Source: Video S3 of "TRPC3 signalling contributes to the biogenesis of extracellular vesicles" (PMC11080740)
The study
The authors use human ovarian cancer cells (SKOV3) to study how extracellular vesicles are released at the plasma membrane, and whether calcium signalling and the calcium channel TRPC3 play a part in it.

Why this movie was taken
It is one of a set of live recordings of untreated and drug-treated cells. The cells were transfected with CD81-pHluorin (green), a vesicle-associated tetraspanin fused to a pH-sensitive GFP that is dark in acidic compartments and bright at neutral pH. The cell was probably given 100 µM histamine and was imaged immediately afterwards by TIRF microscopy, which shows only the part of the cell close to the coverslip, at 37°C. Single channel, single panel, 0.4 frames per second (2.5 s apart) for 5 min. Scale bar 10 µm.

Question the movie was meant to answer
After stimulation, do local changes in CD81-pHluorin signal occur at the cell surface, and if so how often, where, and with what size, brightness and duration?

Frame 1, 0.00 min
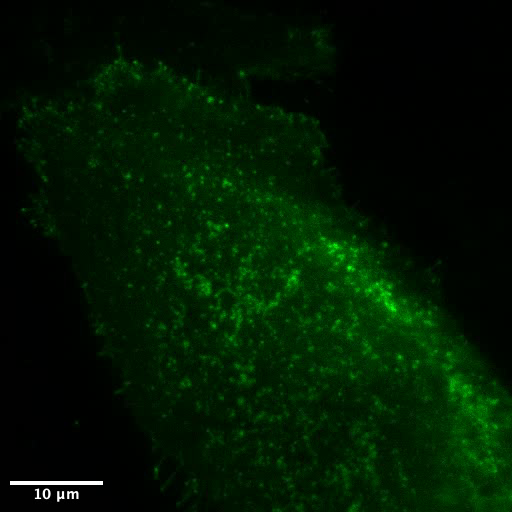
The SKOV3 cell is seen at its adherent underside, where the tetraspanin CD81 sits in the plasma membrane and also cycles through endosomes. Some of these endosomes mature into multivesicular bodies (MVBs), whose small internal vesicles carry CD81. In an acidic MVB lumen the pHluorin tag is quenched; if the MVB fuses with the plasma membrane, its lumen neutralises and the tag should brighten abruptly, then fade as vesicles and membrane CD81 disperse, or persist if vesicles stay trapped beneath the cell. Histamine, the probable stimulus, typically acts through Gq-coupled H1 receptors: IP3 releases stored calcium, while diacylglycerol can open TRPC3. The experiment asks whether such calcium signals trigger fusion here.

At the start the cell already has a substantial pool of CD81 at neutral pH. It forms a faint membrane haze with hundreds of puncta, short curved strands and denser patches, especially along one flank. Fine protrusions at the margin also carry CD81, and a dimmer neighbour lies beyond the broad end. The puncta are probably mixed: tetraspanin-rich domains, membrane folds, early endosomes that are not yet acidic, and vesicles released earlier. The flank patches may partly reflect closer adhesion in the TIRF field. None can be called a fusion event yet, since that requires a sudden rise over time.

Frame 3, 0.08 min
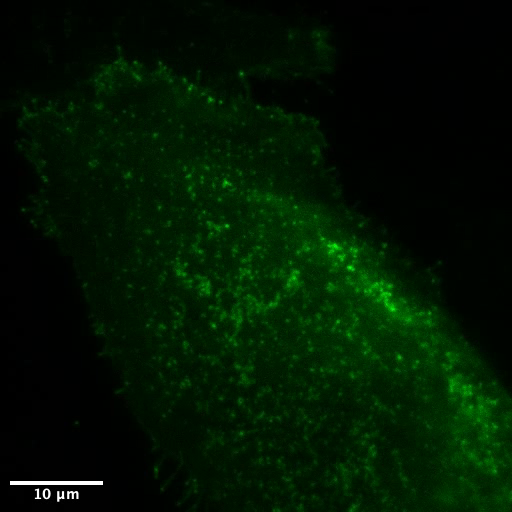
No MVB has visibly fused with the adherent membrane in these first five seconds: no patch of CD81-pHluorin brightens abruptly, and the dense flank patches, central strands and most of the brighter puncta keep their places and shapes. CD81 that holds position this well is probably in slow-moving structures, such as tetraspanin-rich domains, membrane folds, tethered endosomes or vesicles trapped against the coverslip, rather than in fast-travelling carriers. This fits the earlier view that most of the starting signal was already at neutral pH before recording began.

Fainter puncta across the cell and the fine marginal protrusions dim slightly, which more likely reflects bleaching or a small focus shift than loss of CD81. The lack of a burst does not rule out a calcium response, since calcium is not imaged here, and a rise may still need time to bring acidic MVBs to docking and fusion.

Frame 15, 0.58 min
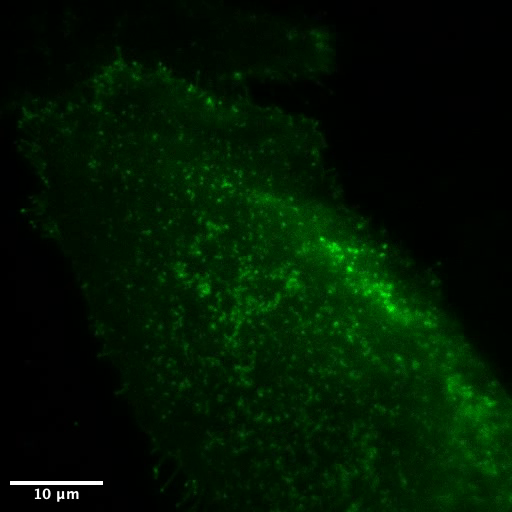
The cell's CD81 remodels gradually over this half-minute, with no clear burst of MVB fusion. Along the dense flank, clusters stay anchored while their individual puncta rearrange, and a few puncta between the clusters and the margin stand out more. The central curved strand also becomes more broken up, its thick end dimming. Changes this slow suggest membrane folds shifting, tetraspanin-rich domains regrouping, or neutral early endosomes moving within the thin TIRF layer, rather than an acidic lumen suddenly opening to the medium.

One punctum in the flank's lower cluster climbs over about ten seconds to a peak near 0.33 min and is close to its earlier brightness five seconds later. Several other puncta, including one on the neighbouring cell's edge, brighten and fade in the same few seconds. Unrelated structures in two cells would not be expected to fuse in step, so a small shared shift in focus or height is the better reading, and I would not count this flare as a fusion candidate. If histamine was given, calcium may already have risen, but these frames show no widespread exocytic response.

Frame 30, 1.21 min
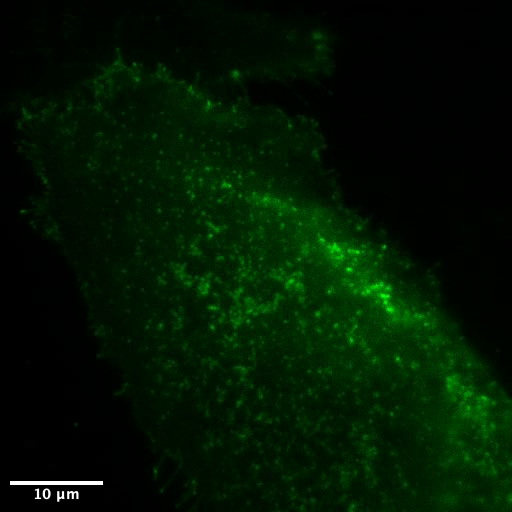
The cell keeps rearranging its surface-accessible CD81 without a clear MVB fusion. The central strand loses its trailing branch and becomes a more compact, mesh-like group of puncta over tens of seconds. That pace suits membrane folds or neutral tubular endosomes remodelling in the TIRF layer better than a lumen suddenly neutralising. The flank clusters stay anchored while puncta within them trade brightness, and the ridge at their upper end becomes slightly more distinct, perhaps as membrane there settles closer to the coverslip.

A punctum inward of the flank brightens at about 0.79 min and then weakens, and another nearby stands out at 1.21 min. Both are small, lie among existing puncta and show no spreading halo, so vertical movement of a carrier explains them as well as brief fusion does.

The upper margin's puncta dim while its thin protrusions remain visible. The footprint as a whole keeps nearly the same brightness over this interval, so bleaching is an unlikely cause; local focus or movement of the marginal membrane fits better. More than a minute in, any calcium rise has not produced an obvious exocytic wave in this footprint.

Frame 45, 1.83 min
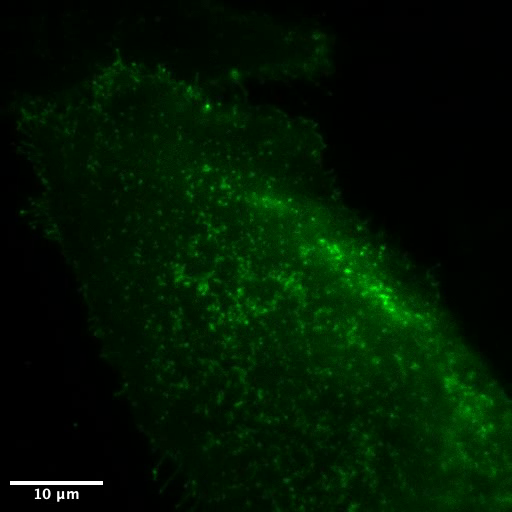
The cell now shows a few local, modest rises in CD81-pHluorin, all at spots already bright, and still no exocytic wave. The most convincing is a marginal punctum facing the neighbour, which strengthens by about a third from roughly 1.7 to 1.83 min and is still bright as the interval ends. A lasting rise would fit MVB fusion with vesicles retained beneath the cell. However, this one climbs over several frames from an existing spot and shows no halo, so a carrier settling at the membrane, or membrane folding at the margin, remains possible.

Inward of the upper end of the flank ridge, a punctum that was already visible at 1.21 min becomes brighter at about 1.6 min and stays so to 1.83 min. Another, between the two main flank clusters, dims and then recovers at about 1.46 min, but only to the brightness it had when recording began, so it is probably a long-lived neutral structure moving slightly in depth rather than a newly opened one.

The central mesh continues to break into separate puncta, while the flank clusters stay anchored. The inner punctum that stood out at 1.21 min has faded, probably by leaving the TIRF layer or dispersing. If calcium is acting, its visible effect is sparse and local.

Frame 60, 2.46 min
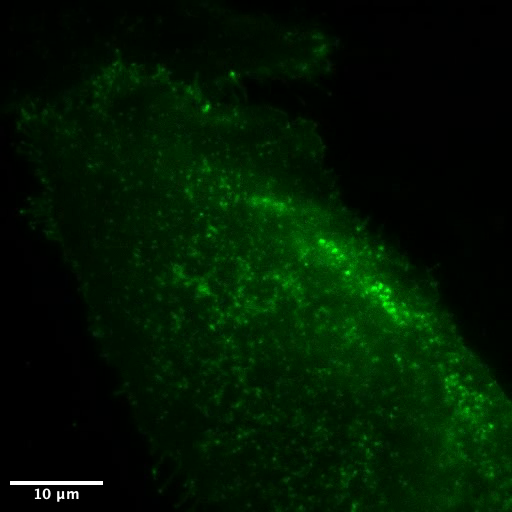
The cell's strongest lasting local rise so far continues at the margin facing the neighbour, though it still lacks the abrupt onset of a clear MVB fusion. The punctum there climbs to about two-thirds above its earlier level by 2.0 min, holds for some twenty seconds and starts to fall after 2.4 min. A rise spread over about fifteen seconds at an already bright spot could be vesicles gathering after small fusions, but a neutral carrier settling against the membrane or a fold forming explains it as well.

Within the lower flank cluster, one punctum on the marginal side nearly doubles at about 2.1 min and stays bright, helping the cluster to look like a row. It sits against brighter neighbours and shows no halo, so regrouping of carriers or tetraspanin-rich domains is as likely as fusion. The further sharpening of flank puncta up to 2.46 min, strongest farther down the flank, comes as the inner mesh and opposite margin soften. A slight focus or tilt change probably causes most of it.

The candidate inward of the ridge is back near its earlier level, which fits a carrier withdrawing or dispersal after fusion. The punctum between the clusters persists. Nearly two and a half minutes in, any calcium effect on exocytosis remains sparse.

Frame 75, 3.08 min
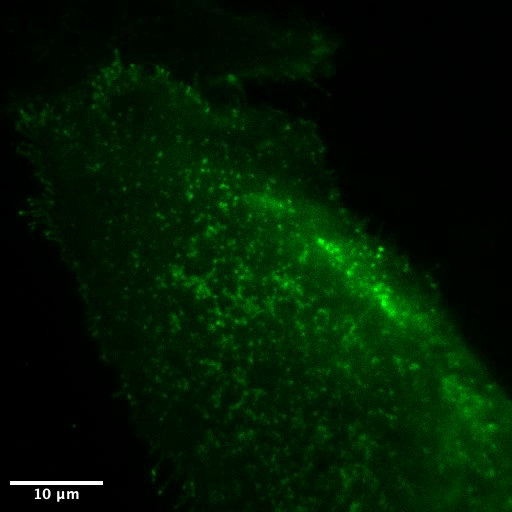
The cell again shows no clear MVB fusion. Its CD81 network stays largely in place, and most of the apparent change comes from a focus shift. Between 2.46 and 2.58 min the flank puncta blur together while the inner mesh and the fine marginal protrusions sharpen, and this then largely holds. The mesh reappears where it was, so it is likely a stable set of membrane folds, tetraspanin-rich domains or neutral tubular endosomes. The membrane haze of both this cell and its neighbour is now roughly a tenth brighter than at about 1.2 min. A rise shared by two cells fits a change in focus or illumination depth better than CD81 delivered by exocytosis.

The punctum between the flank clusters persists, though dimmer. A small pair between the flank and the outer margin is clearer from about 2.5 min and remains through 3.08 min, but it was faintly present before and shows no halo, making it a weak fusion candidate.

The marginal punctum facing the neighbour loses about half its peak brightness by 2.54 min, holds near its original level until about 2.9 min, then weakens again. The first drop spans the focus shift, so only part of it need be dispersal or withdrawal from the TIRF layer.

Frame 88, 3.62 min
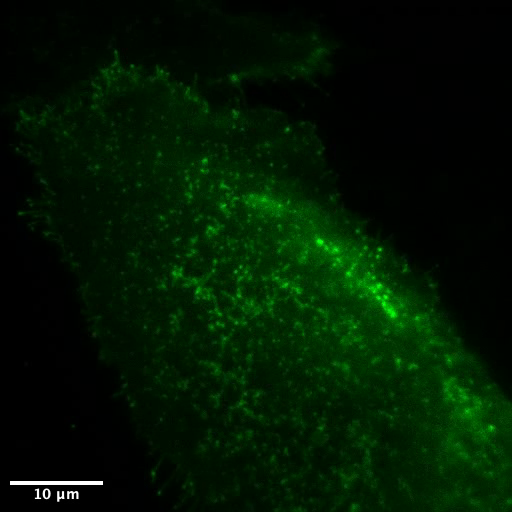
The cell still shows no clear MVB fusion, and the most conspicuous flare belongs to its neighbour. A punctum at the neighbour's edge, visible from the start, nearly doubles from 3.17 to 3.29 min and returns close to its earlier brightness within about five seconds. It changes from a soft spot to a compact one as it flares, and it flickered similarly at about 0.33, 1.4 and 2.4 min. Repeated brightening of one lasting structure suggests a vesicle or fold on a thin edge moving up and down in the TIRF layer, since one MVB would neutralise once.

The cell keeps its main stores of surface-accessible CD81 in place. The lower flank cluster resolves into separate puncta by 3.62 min, but the mesh and other regions sharpen in the same few frames, so better focus across the whole footprint probably accounts for most of this.

Inward of the flank, a curved CD81 structure one to two micrometres across keeps its loop until about 3.5 min, then opens into a bent strand and puncta. A neutral tubular endosome remodelling, a membrane fold flattening, or the rim of a larger vacuole breaking up could look like this.

The pair near the outer margin dims a little but remains detectable, so it stays a weak fusion candidate. Any stimulus-driven release in this footprint remains sparse.

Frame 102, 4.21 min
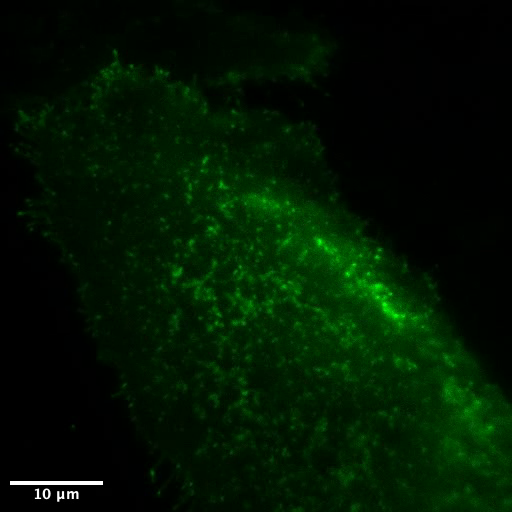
The cell remodels its existing CD81 structures along the flank, again without a clear MVB fusion. From about 3.9 min the lower cluster's tip, compact until then, lengthens and bends toward the margin, and by 4.21 min a curved tail runs out from it, a micrometre or two long with a fainter continuation. This gradual, directed growth from an already neutral structure probably reflects a tubular endosome extending or a membrane fold spreading, and it lacks the abrupt onset and radial fading expected when an MVB empties. Separate puncta lining up, or membrane settling closer to the coverslip, could look similar.

Between the ridge and the upper flank cluster, a faint spot becomes a bright punctum at about 3.7 min and dims over the next ten seconds or so. It shifts outward and pairs with a second spot as it does so, so a small neutral carrier moving through the TIRF layer is likelier than fusion.

Flank puncta merge into a smoother band around 4.0 min and only partly separate again, so a focus change probably contributes. The neighbour's edge punctum drops by half at the same moment and does not recover. The inner mesh stays anchored, while a strand on its flank-facing side becomes longer and more continuous. The pair near the outer margin dims but persists. More than four minutes in, no widespread exocytic response is visible.

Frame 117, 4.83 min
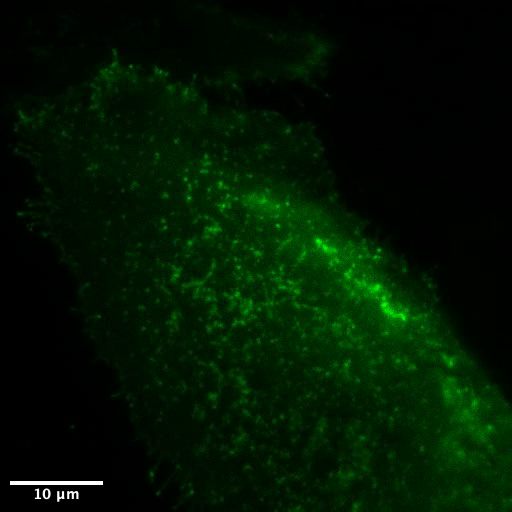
The cell keeps the curved CD81 structure at the lower flank cluster's tip and consolidates it, still without a clear MVB fusion. From about 4.5 min the bend brightens and sharpens into a short hook, with only a faint continuation toward the margin. Holding this shape for more than half a minute makes a brief chance alignment of puncta less likely and fits a stable membrane fold or neutral tubular endosome. The hook still looks beaded at times, so a row of tethered vesicles remains possible.

Inward of the lower flank, scattered puncta gather from about 4.6 min into a curved structure one to two micrometres across, which is plain by 4.75–4.83 min. It forms over several frames with no bright onset, so a neutral tubule or membrane fold bending into the TIRF layer is more likely than fusion. The upper cluster stays anchored as a short strand, and a branched strand in the inner mesh is somewhat more distinct by 4.83 min. The pair near the outer margin persists, again with no sharp onset.

Near the end of the recording, the cell shows slow remodelling of already neutral CD81 and a few weak fusion candidates, not a stimulated burst. Fusions briefer than the sampling interval could have been missed, and this recording alone cannot show the stimulus's effect.

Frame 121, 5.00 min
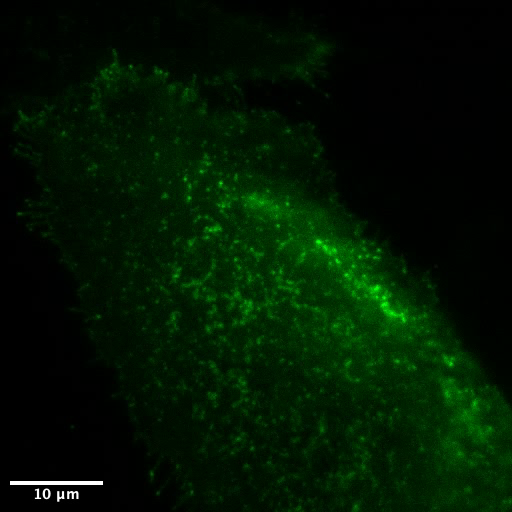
The cell ends the recording without a clear MVB fusion, and its surface-accessible CD81 is arranged much as before. The hook at the lower flank cluster's tip keeps its shape and nearly all of its brightness but looks more beaded by 5.00 min, with its end turned further aside, while its faint continuation toward the margin is nearly lost. The beading makes a row of closely spaced vesicles or tetraspanin-rich domains somewhat more plausible than I suggested, though a constricted tubule remains possible. Puncta between the upper cluster and the margin separate more clearly, probably helped by a slight focus change.

Inward of the lower flank, the curved structure formed before 4.83 min keeps its outline and one side of it becomes brighter. It probably remains a neutral tubular endosome or membrane fold within the TIRF layer, since no bright onset or spreading halo accompanies the change.

Over five minutes, this footprint shows slow remodelling and only weak fusion candidates. That does not exclude release elsewhere, small or brief fusions, or a calcium response without visible exocytosis.

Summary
CD81 marks the plasma membrane, endosomes and the internal vesicles of MVBs. Its pHluorin tag is quenched in acidic lumens, so MVB fusion should give an abrupt local flash that fades or persists. Histamine, the probable stimulus, would typically raise calcium through H1 receptors, but calcium was not imaged. In HeLa cells 100 µM histamine quickly raised MVB fusion, and calcium chelators did not significantly reduce this (PMC5839777).

From 0.00 min the SKOV3 cell already had abundant CD81 at neutral pH, in hundreds of puncta, short strands and flank clusters. By 1.21 min the central strand had become a mesh. A marginal punctum facing the neighbour strengthened from about 1.7 min, held from 2.0 to 2.4 min and then faded. A focus shift at about 2.5 min explains much of the flank's apparent reorganisation, and a slow rise in haze to about 3.1 min was shared by the neighbour. From 3.9 to 5.00 min a curved tail and then a beaded hook formed at the lower cluster's tip. The cell mainly remodelled existing neutral CD81, with no exocytic wave.

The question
The movie answers this partly. Local changes do occur, but none is a clear MVB fusion. The best lasting rise, at the margin, started from an existing spot 0.5–0.6 µm across, gained about two-thirds over some fifteen seconds, and lost that gain by 2.54 min. A punctum near the ridge gained about 40% from 1.6 min and was back near its earlier level by 2.1 min. The pair near the outer margin stood out from about 2.5 to 4.0 min but was fainter before and after. Brief flares at 0.33 min (several puncta in both cells) and 3.25 min (the neighbour's edge) look like changes in height or focus.

By a strict criterion, an isolated spot jumping from dark within one or two frames, this recording has no event. The one that file order makes the untreated recording has about eleven, and the one that it makes ionomycin has about fourteen. Here a comparable flash would rarely be missed, though a dimmer one could be. One cell per condition, display scaling that may differ, 2.5 s sampling and no pre-stimulus period still prevent attribution to the stimulus.

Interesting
1. The inner CD81 looks more strand-like at 4.21 and 5.00 min than at 1.21 or 2.46 min, curved structures one to two micrometres across open and form inward of the flank, and the flank hook forms late. The cell may be forming tubular endosomes or membrane folds. Confidence is moderate that strands appear, since they lengthen even when focus is no better, and low on their identity. A membrane dye, endosome markers and brief external acidification, which quenches only surface-exposed pHluorin, would help separate these.

2. The flank clusters and ridge hold position for minutes while their puncta rearrange. They may be tetraspanin-rich adhesion zones, or simply membrane closer to the coverslip. Confidence is high in the persistence, low in the cause. Imaging paxillin or integrin with a uniform membrane marker, plus photobleaching recovery, would test this.

3. A bright punctum at the neighbour's edge flickers repeatedly, shifts about 0.7 µm along it between 0.00 and 2.46 min, and dims abruptly at 4.00 min without recovering. It could be a vesicle on a protrusion bobbing in the TIRF layer, or a retracting contact. Confidence is high in the flicker and low in its cause. Faster two-colour imaging of differently labelled neighbours would show whether CD81 transfers between cells.

